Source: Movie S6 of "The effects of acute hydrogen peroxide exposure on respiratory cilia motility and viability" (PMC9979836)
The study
The author incubates pieces of freshly isolated C57/BL6 mouse trachea for 10 min in medium with different hydrogen peroxide (H2O2) concentrations or none (sham), washes them three times, and examines cilia motility, cilia generated flow and cell viability at set times from 0 to 120 min afterwards.

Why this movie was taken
It gives representative examples of the ciliated tracheal epithelium 60 min after treatment. Four panels: A, 0.1% H2O2; B, 0.2%; C, 0.5%; D, 1%. There is no sham panel. Label-free DIC microscopy, 63x oil objective, 37 °C; no fluorescent marker. In the study, 0.50 µm microspheres were added to the bathing medium to track flow. The printed "60 mins" is the time after treatment, not a running clock. The study recorded 1 s movies at about 300 fps and 20 s movies at 30 fps; which was used here, and the playback speed, are not stated. Scale bars 10 µm.

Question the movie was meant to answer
60 min after treatment, what motion, if any, do the cilia and the particles in the medium show at each H2O2 concentration, and does it differ between panels?

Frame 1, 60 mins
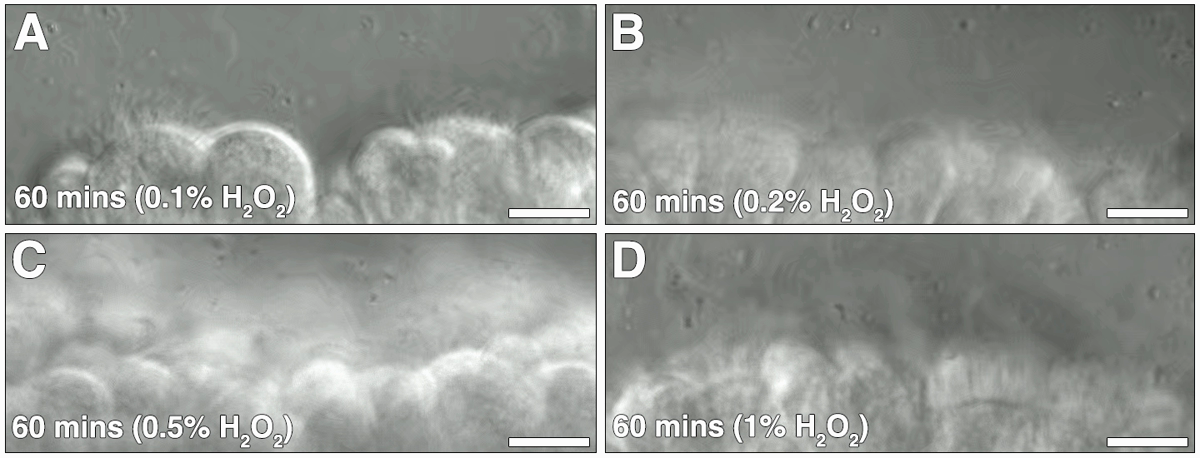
This is the airway's mucus-clearing surface: mouse tracheal epithelium in profile, with multiciliated cells among non-ciliated, largely secretory cells. In healthy trachea each ciliated cell carries a few hundred cilia, whose axonemal dyneins spend ATP to slide microtubule doublets and bend the shaft. Coordinated beating at roughly 10 to 20 Hz drives fluid along the surface. H2O2 crosses membranes, oxidises protein thiols and can deplete ATP, so it could stop the motor, starve it or kill the cell. The experiment asks what motility remains an hour after a 10 min pulse, using the cilia and suspended particles as readouts.

The cilia have not been stripped off wholesale. At 0.1%, tufts of separate shafts about 5 µm long stand on the cells, and at 1% a dense upright row still covers a flat apical surface. At 0.2% the fringe is soft, and at 0.5% haze hides most of it; poor focus could explain either, so blur is not evidence of beating. Smooth, bulging domes, clearest at 0.1%, may be secretory cells or cells swollen by injury; without a sham panel I can't tell. Small particles, probably including the microspheres, lie in the medium, but one frame cannot show beating, flow or viability.

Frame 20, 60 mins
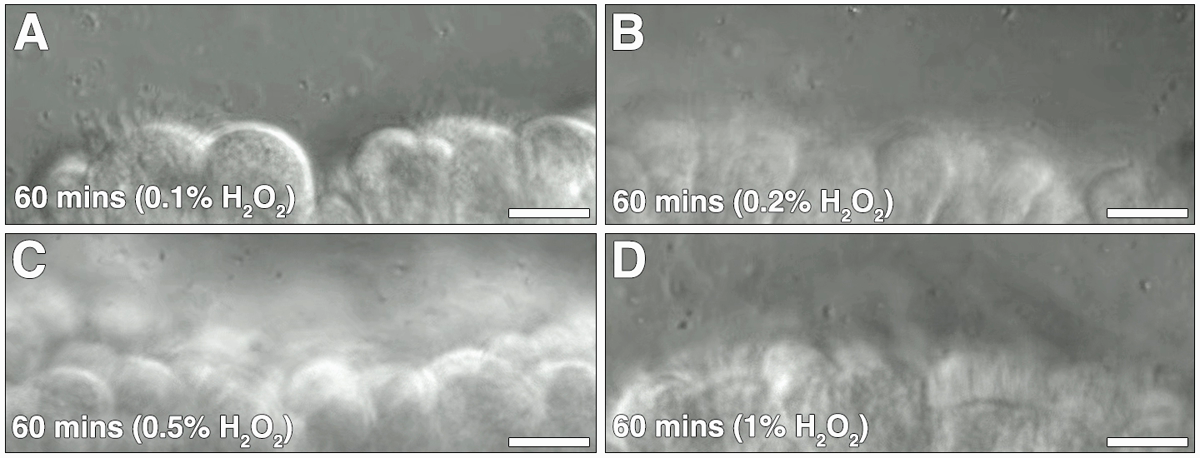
At 0.1%, cilia are still moving and the fluid above them flows. The shafts on both tufts change lean and grouping from frame to frame while the cell bodies beneath stay fixed. Residual dynein-driven bending is the best explanation: a stiff axoneme should not swing by a micrometre through thermal motion, although I see no repeated stroke and recovery. Nearby particles jitter, but they also advance one way along the surface, by about 3 µm on average and up to 6 µm. Brownian motion alone would leave no shared direction, so these cilia are probably still pumping, weakly.

At 0.2%, the few traceable particles also travel about 2 to 5 µm in one direction, so fluid moves there too, although the soft fringe hides the cilia. At 0.5%, jitter dominates, with a net shift of only about 1 µm; haze hides the cilia.

At 1%, the row stays upright and in register, and particles have no net drift, so these cilia appear immotile. Because the shafts remain attached, motor failure or ATP loss is more likely than shedding.

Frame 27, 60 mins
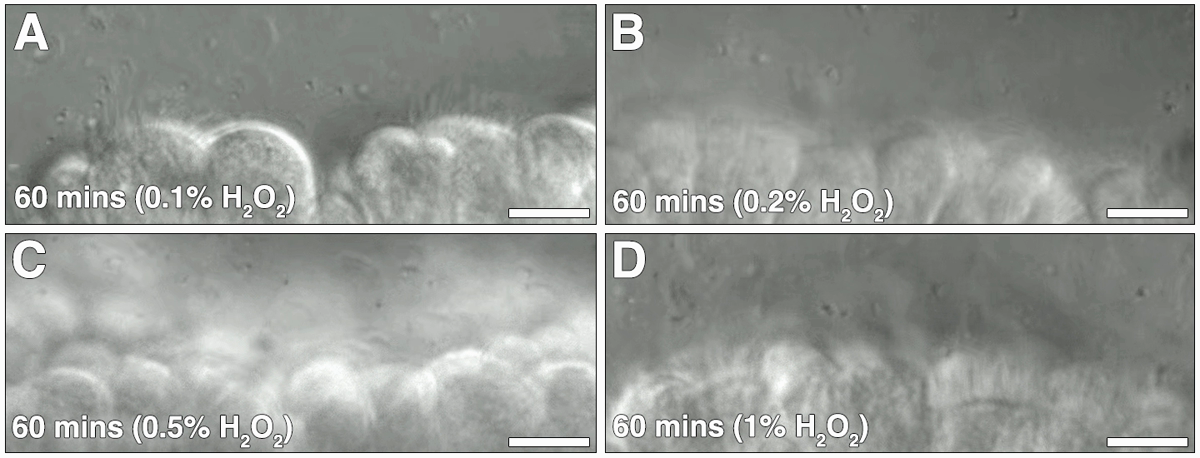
At 0.1%, the cilia keep shifting and the fluid keeps moving along the surface, so the shafts are probably still doing work. Both tufts regroup and change lean between successive frames, while the large domed cell beside them keeps its outline and granular interior. Nearly all traceable particles advance the same way, by a little over 1 µm on average, with some Brownian steps backward. That is slow but shared, which jostling of limp shafts would not produce. Without the frame interval I cannot give a beat frequency.

At 0.2%, a large defocused particle travels about 3 µm along the surface, the same way as most others. The cell borders there do not drift, so this is fluid movement. The rounded cell at the tissue edge blurs and sharpens repeatedly; moving cilia in front of it or small focus changes could cause that.

At 0.5%, particles show almost no net travel over this short interval, so any flow is weak. At 1%, the attached row holds its pattern and particles only jitter, consistent with immotile cilia. None of this establishes whether the cells are alive.

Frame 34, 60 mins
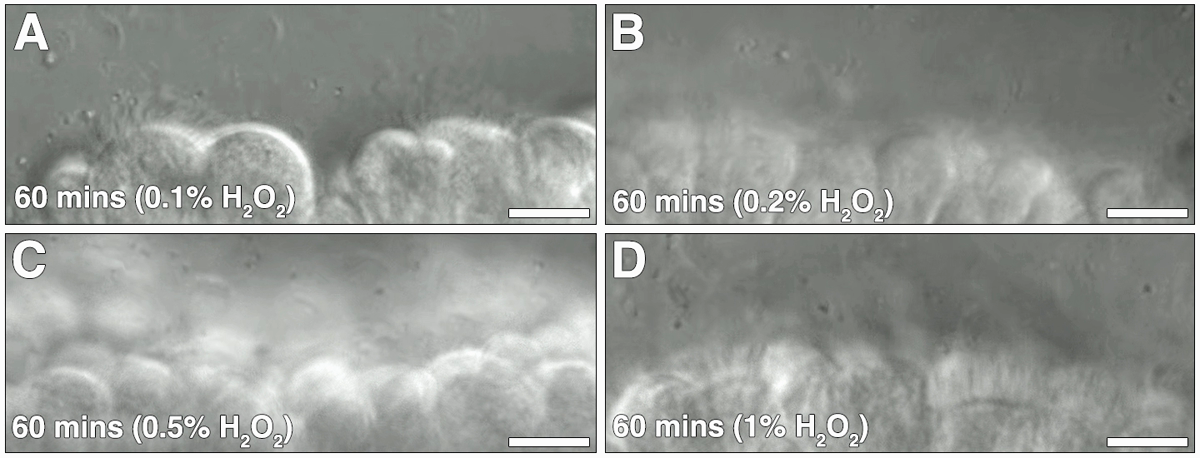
The concentrations now separate by flow. At 0.1%, particles move on along the surface by about 1 µm on average, and the shafts on both tufts again change lean over fixed cells, still without a clear power and recovery stroke. At 0.2%, the large defocused particle advances about 2.5 µm the same way.

At 0.2%, the rounded edge cell and the border beside it flicker rhythmically, each with its own period of roughly two and a half to four frames. Tissue drift or refocusing would affect neighbouring cells together, so cilia beating over these cells are the likelier cause, though I see no separate shafts there.

At 0.5%, one hazy patch over the cells also flickers regularly, every three to four frames, so some hidden cilia may still beat. Particles mostly jitter, with a slight net drift along the surface of under 0.5 µm. Thin curved filaments a few micrometres long fade in and out of focus in the medium; they could be detached cilia or debris, so limited shedding stays possible.

At 1%, the attached row holds its pattern, with no detectable beating, and particles share no direction.

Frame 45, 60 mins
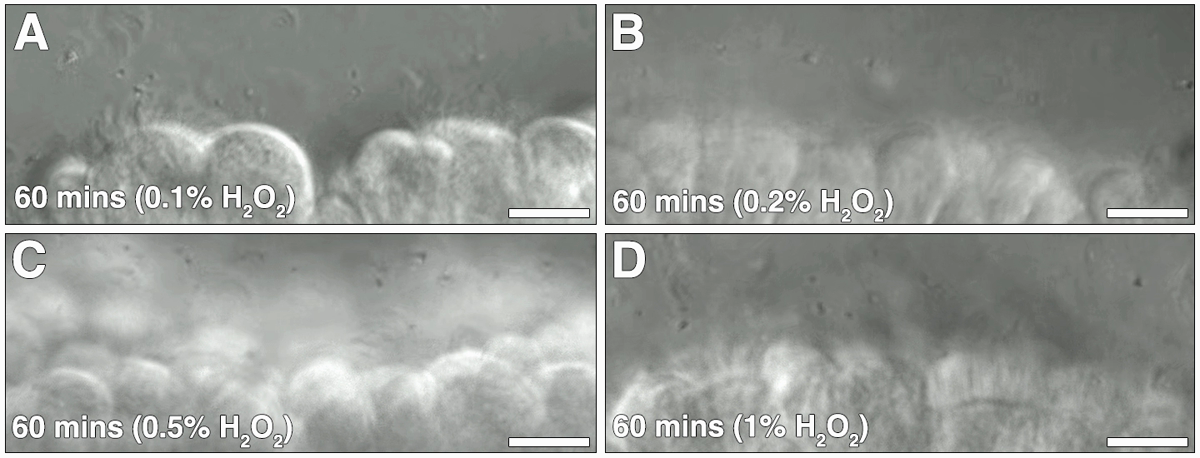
At 0.5%, the fluid above the epithelium is nearly, but not quite, still. An elongated particle, probably a pair of stuck microspheres or debris, changes orientation from lying along the tissue to pointing away from it, yet its centre stays within about 1 µm. Turning in place fits rotational Brownian motion, although tilting through the focal plane could add to it. Three quarters of the traceable particles nevertheless creep the same way along the surface, by about 0.5 µm on average, so weak pumping by the obscured cilia remains possible.

The fluid moves faster at lower doses. At 0.1%, particles advance about 2 µm while the shafts shift above fixed cells, and the large dome neither swells further nor ruptures. At 0.2%, every particle I can follow moves the same way, by about 2 µm, and the large defocused one by about 5 µm. That shared travel over stationary tissue is bulk flow.

The 1% row keeps its pattern and its particles jitter without a clear direction, so its cilia still appear immotile and its fluid unstirred.

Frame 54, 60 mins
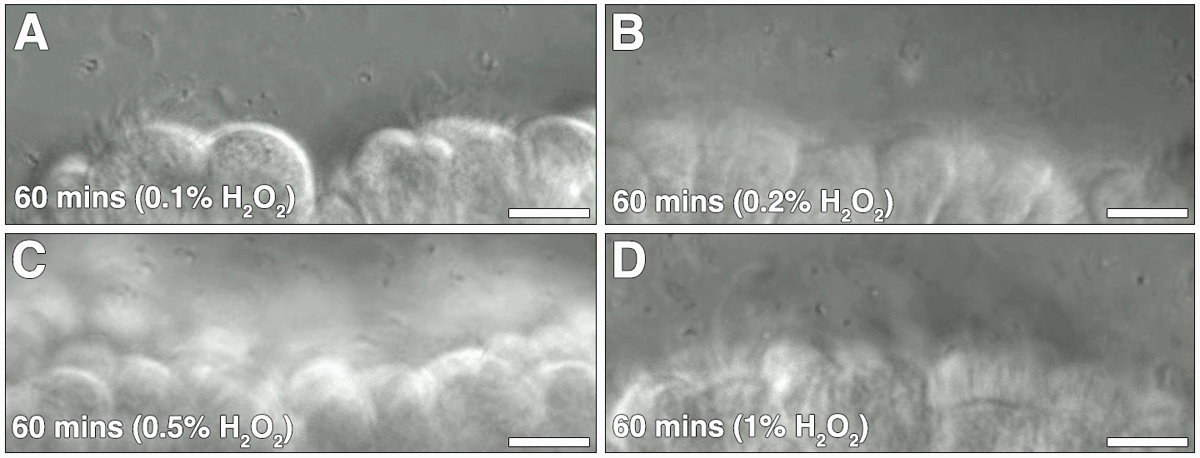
At 0.2%, flow and rhythmic ciliary motion now appear together. Nearly all traceable particles drift the same way along the surface, by about 1.5 µm on average and the large defocused one by about 3 µm, while the cell border below stays in place. Streaks over the apical surface of one cell now flicker with a period close to three frames; the edge cell and the border beside it keep their own different periods. Cells beating at independent rates would look like this, whereas drift, focus or playback would give one shared pattern. These cilia are therefore probably still beating and driving the flow, though I cannot resolve a stroke or exclude a contribution from convection.

At 0.1%, the shafts keep regrouping over fixed cells and every traceable particle advances, by nearly 2 µm on average, so flow continues there too. At 0.5%, most particles creep forward by about 0.7 µm, and hazy patches over the cells also flicker regularly, which suggests a few cilia beating weakly. At 1%, the row holds its pattern and particles mainly jitter, consistent with immotile cilia.

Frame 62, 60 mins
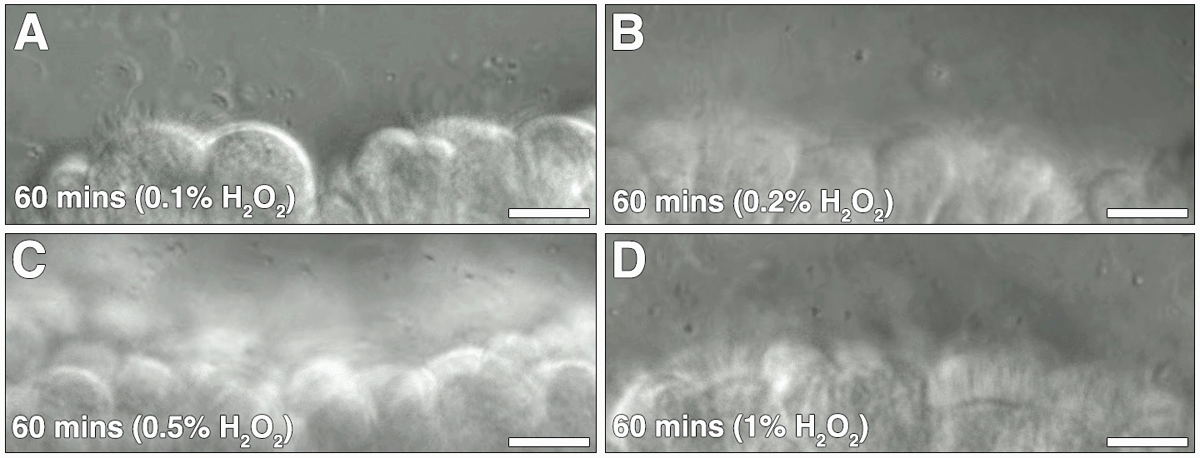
The fluid at 0.1% keeps moving along the surface, and more particles make it plain. Every one I can follow, above the left tuft, beside the dome and near the other tuft, advances the same way by roughly 1 to 4 µm, about 2 µm on average, while the cells stay fixed. Because the shafts also keep changing lean, weak ciliary pumping is the most reasonable explanation; slow convection could add to it, and no stroke is resolved. A curved filament, possibly mucus or a detached cilium, comes into view near one particle.

At 0.2%, the two followed particles continue together, the defocused one by about 4 µm, keeping nearly the same spacing above stationary tissue, and all others share the direction. With rhythmic motion still present over the cells below, pumping by beating cilia is likelier than a passing current.

By contrast, particles at 0.5% jitter without net travel over this interval, and the 1% row again shows no detectable beating.

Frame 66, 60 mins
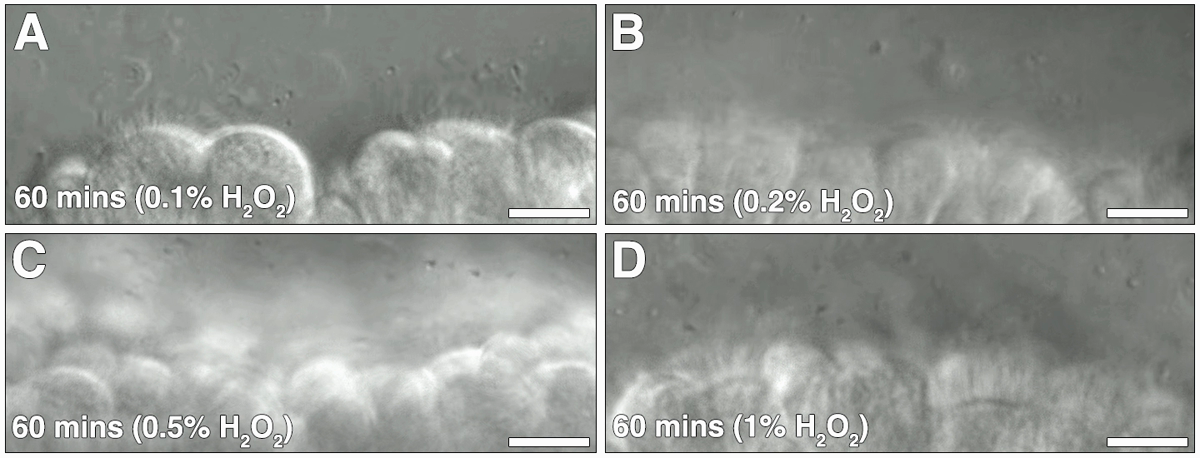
The drift at 0.1% slackens over this very short interval. Two neighbouring particles beside the large dome swing from level to tilted and hardly advance, while others around the tissue creep forward by only about 0.3 µm on average. Four frames are too few to call this a stop, because Brownian steps are then as large as the flow itself. Cilia on both tufts still regroup over fixed cells, so pumping may continue or briefly weaken.

At 0.2%, the particles move on together, again along the surface and with stable tissue below; the defocused one gains about 1 µm. The drift therefore persists over cells whose surface still flickers, consistent with weak pumping by beating cilia.

At 0.5%, the elongated particle reorients while moving under 1 µm, and a neighbour shifts similarly little in a different direction. At 1%, the row keeps its pattern, still consistent with immotile cilia.

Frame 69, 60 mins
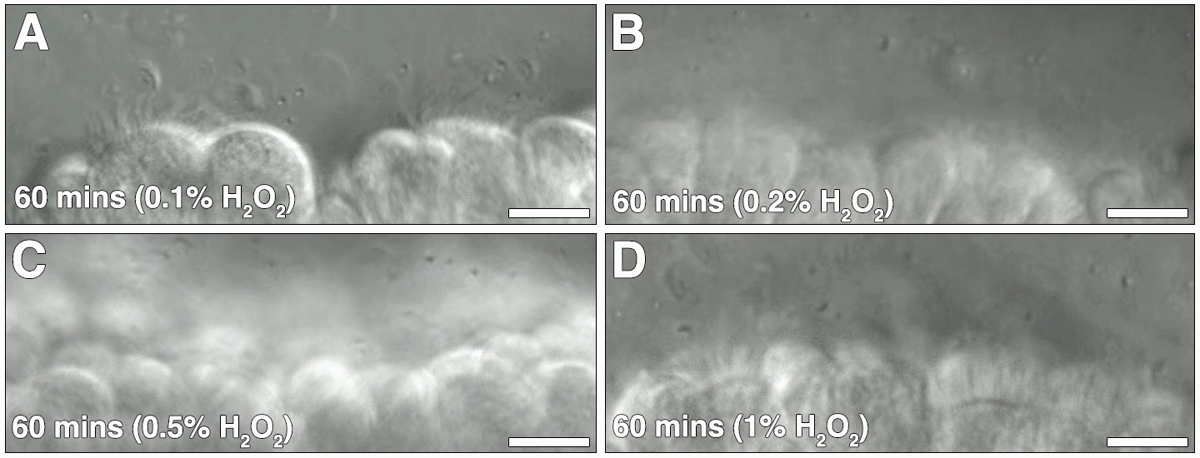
At 0.1%, the fluid is moving along the surface at its usual slow pace, so the slack interval was brief. Nearly all traceable particles shift the same way, by about 0.6 µm on average, and a curved filament above the left tuft moves with them. Around the large dome the particle closest to the cell moves about 0.4 µm and the farthest about 1.6 µm. Slower movement near the cell fits viscous drag at a stationary wall, but over three frames Brownian jitter could produce much of that spread. Shafts on the left tuft splay and separate more clearly at its margin; active bending is the likeliest cause, although refocusing could contribute and no stroke is resolved.

At 0.2%, the followed particles move on together by roughly 1 µm, over cells whose surface keeps flickering. At 0.5%, particles shift slightly in differing directions. At 1%, the row and nearby particles barely change, still consistent with immotile cilia.

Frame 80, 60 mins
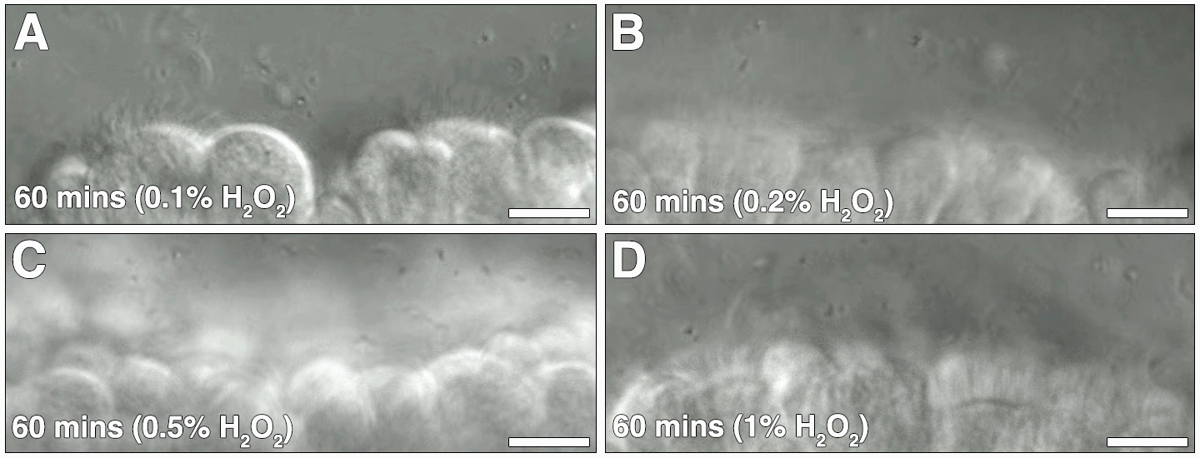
At 0.1%, the fluid keeps drifting along the surface at much the same slow rate. Three neighbouring particles beside the large dome advance together by roughly 1.5 to 3 µm, almost in formation, while its outline and granules stay fixed. A curved filament farther from the cells travels about 6 µm the same way. Slower motion close to the dome fits viscous drag at a wall without cilia; faster fluid just above the tips of the neighbouring tufts would fit local pumping, though a broad current shearing over the tissue would also be slowed at the wall. Shafts on both tufts still shift, but I see no stroke and recovery.

At 0.2%, the two followed particles move on together by about 4 µm above stable tissue, and the surface of the cells below still flickers with each cell's own period. Beating cilia are the likely driver.

At 0.5%, particles are scattered by up to about 2 µm, with most ending slightly farther along the surface, a net creep of about 0.7 µm. At 1%, the upright row keeps its pattern and nearby particles show no clear drift, consistent with immotile cilia.

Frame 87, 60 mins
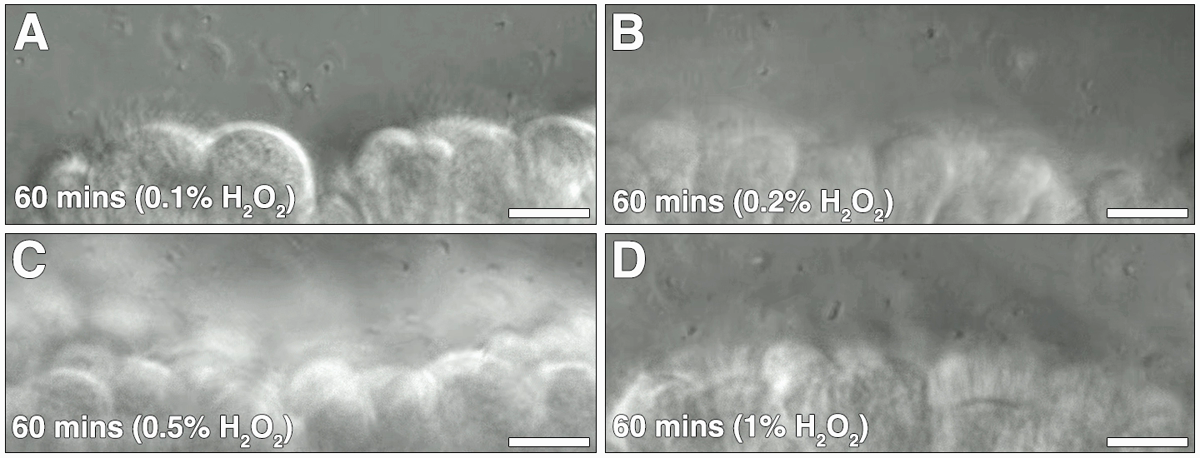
At 0.2%, the fluid keeps moving slowly along the surface: a followed particle advances about 2 µm and a more defocused one about 3 µm the same way, while the cells below stay put. Their steady progress is hard to explain by Brownian motion. Because the surface of the cells still flickers rhythmically, weak pumping by beating cilia is the likely driver, although the soft fringe hides the strokes.

At 0.1%, the drift continues but loses its formation. Near the large dome, two particles move about 1 to 2 µm, partly along the surface but also away from the cells, while a third swings to the other side of its neighbour. The curved filament still travels roughly 2 µm along the tissue. A weak current with Brownian jitter on top fits this. Shafts on both tufts still regroup above fixed cells, with no resolved stroke.

At 0.5%, particles mostly jitter, with a slight net creep along the surface of under 0.5 µm. At 1%, the attached row keeps its pattern, consistent with immotile cilia; an elongated particle above it becomes more distinct, probably by entering focus.

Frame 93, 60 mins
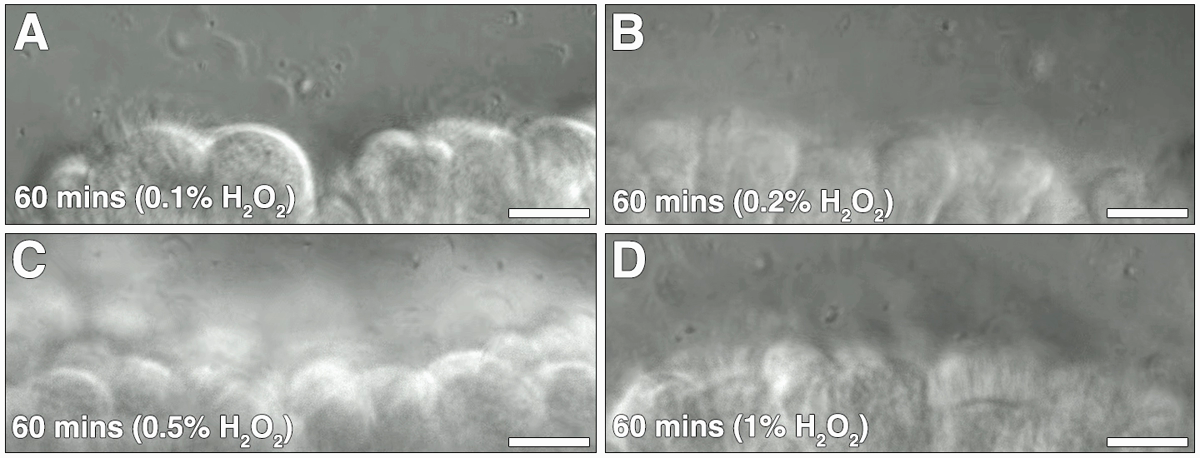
At 0.2%, the fluid still flows slowly along the surface: a sharper particle and a defocused one advance roughly 2 and 2.5 µm the same way, and every other traceable particle shares the direction, above cells that stay put. Drift this persistent cannot be Brownian. The rhythmic flicker over the cells points to beating cilia as its driver, although no single stroke can be seen in the soft fringe.

At 0.1%, particles move forward by a little under 1 µm on average. One beside the large dome advances about 1.5 µm along the surface, while its neighbours crowd together and lose focus, making their transport hard to follow. Curved filaments farther out become more distinct; detached cilia or mucus strands are both possible. Cilia on both tufts keep changing lean above fixed cells, which suits active bending but shows no resolved beat.

At 0.5%, most particles creep about 0.4 µm along the surface through much larger jitter, so flow is very weak. At 1%, the attached row keeps its pattern, and an elongated particle moves less than about 1 µm, toward the epithelium rather than along it, consistent with immotile cilia.

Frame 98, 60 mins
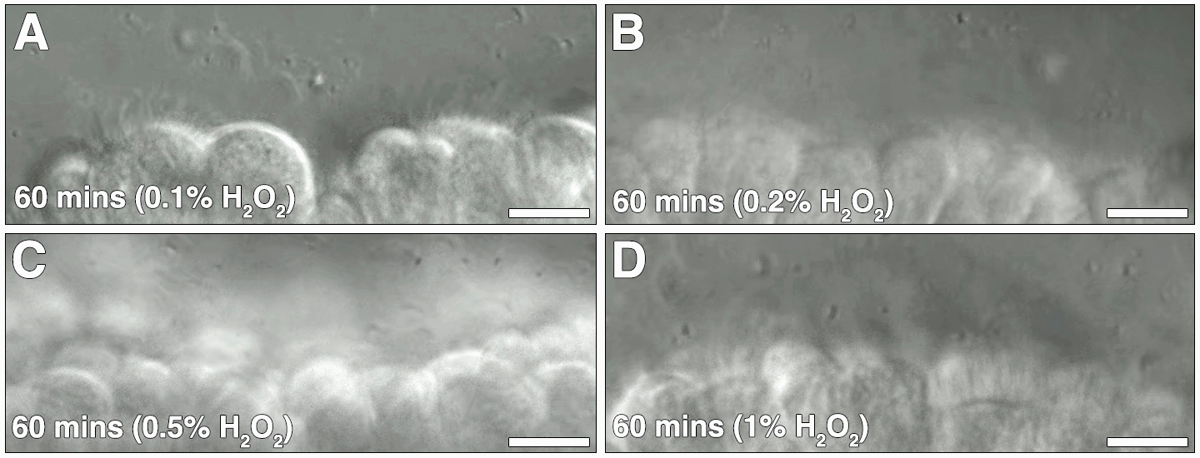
At 0.1%, slow flow along the surface continues and partly realigns the particles that had crowded together. The most distinct one beside the large dome advances about 1.5 µm, with a smaller shift away from the cells, one neighbour moves roughly 1 µm the same way, and another hardly moves. That spread is what Brownian steps add to a slow current. Shafts on the left tuft, including those nearest the dome, again change lean and separation over fixed cells, so weak active bending remains the best explanation, but no stroke is resolved.

At 0.2%, the sharper particle advances almost 2 µm and the defocused one about 1.4 µm in the same direction, above stationary tissue. Their similar pace is expected of particles carried in one flow, and the flickering surface below them suggests that cilia drive it.

At 0.5%, the traceable particles stay within about 1 µm. At 1%, the row keeps its pattern and nearby particles also shift little, consistent with immotile cilia.

